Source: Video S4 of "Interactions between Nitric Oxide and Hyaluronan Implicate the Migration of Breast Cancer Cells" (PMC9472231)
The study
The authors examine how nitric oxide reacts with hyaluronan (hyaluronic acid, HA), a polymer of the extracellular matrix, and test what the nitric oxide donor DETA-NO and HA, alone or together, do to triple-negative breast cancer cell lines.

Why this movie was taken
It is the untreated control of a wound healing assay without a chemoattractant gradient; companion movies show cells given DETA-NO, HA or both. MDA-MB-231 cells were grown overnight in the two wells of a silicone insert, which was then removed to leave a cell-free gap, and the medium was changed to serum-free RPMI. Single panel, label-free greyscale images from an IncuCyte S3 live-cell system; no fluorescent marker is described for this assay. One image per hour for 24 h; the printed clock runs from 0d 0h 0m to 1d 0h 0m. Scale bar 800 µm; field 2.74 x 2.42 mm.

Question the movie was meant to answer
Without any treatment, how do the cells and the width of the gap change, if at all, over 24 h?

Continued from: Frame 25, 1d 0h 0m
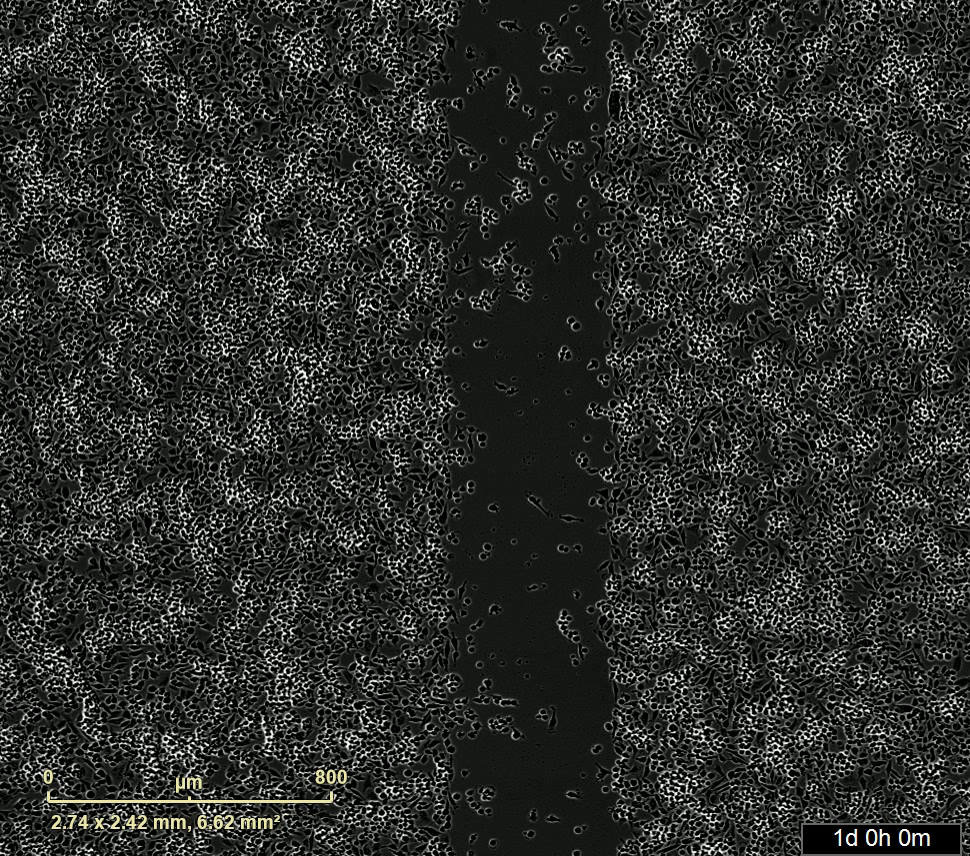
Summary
Two crowded sheets of MDA-MB-231 cells flank bare substrate, with free space but no chemical gradient or serum to direct them. At 0 h most cells are rounded and tightly packed. By 3–6 h more have flattened or elongated, probably through integrin adhesion and actin assembly, and small clearings open between refractile patches. The sheets grow steadily patchier through the day, and individual patches gather and disperse within hours, for example between 15 and 19 h. Local contraction, clumping and respreading probably drive this turnover.

The dense sheets stay about 440–460 µm apart throughout. At 7 h the imaged field shifts, and the gap's loose cells are redistributed: rounded clumps vanish from one border and appear toward one end, while a spread cell keeps its place. The plate was probably moved, so these arrivals are not migration. Spindle-shaped cells are present in the gap by 6–10 h and long ones lie in mid-gap by 21–24 h, and cell cover there rises slowly. The surface therefore permits adhesion, yet the borders only fray. Missing serum, crowding and cell condition all remain possible contributors.

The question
Untreated cells change shape and rearrange but barely narrow the gap. The dense edges are about 450–460 µm apart at 0 h, about 450 µm from 8 to 16 h and about 440–445 µm at 24 h, a loss of less than one cell length. Counting cells and clumps that come to touch the borders, open width falls more, from about 425 µm at 1 h to 350 µm, but part of that is settled clumps. Away from the crowded end, cells cover about 10% of the gap interior at 7 h and 17% at 24 h, by spreading, arrival or both. The 0, 6, 13, 19 and 24 h frames show this; the 6–7 h pair shows why border position alone misleads. Measured the same way, three companion wells that jump at the same hour lose roughly 130–300 µm of open width, so the assay can show closure and lack of serum alone need not prevent it. No frame names the treatments, so which well is untreated rests on file order. Hourly images rarely let single cells be followed, and one well shows neither variability nor the cause of the stall.

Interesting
First, isolated gap cells elongate and move while border cells mostly stay with their sheets. Crowding or cell–cell attachment may restrain departure. I am fairly sure of the contrast, unsure of the cause. Seeding at several densities, with and without serum, and tracking labelled nuclei every few minutes would test it.

Second, rounded patches form and dissolve within hours, and one spot in mid-gap alternates hourly between spindle and rounded pair, so rounding seems at least partly reversible rather than simply death. I am confident that the shapes change, less so that the same cells respread. A membrane label with a death dye, confocal depth and low-dose myosin inhibition would separate contraction, piling up and dying.

Third, the disturbance at 7 h acts as an accidental adhesion test: rounded clumps were moved, whereas a spindle cell held. Clumps landing then partly loosen over later hours, with more spindles among them. They may slowly deposit or remodel matrix that improves their grip, or recover from detachment; this is speculative. Washing wells at set times and counting what stays would measure attachment; precoating the gap with fibronectin or collagen should hasten spreading if adhesion limits it, and blocking β1 integrin should prevent it.

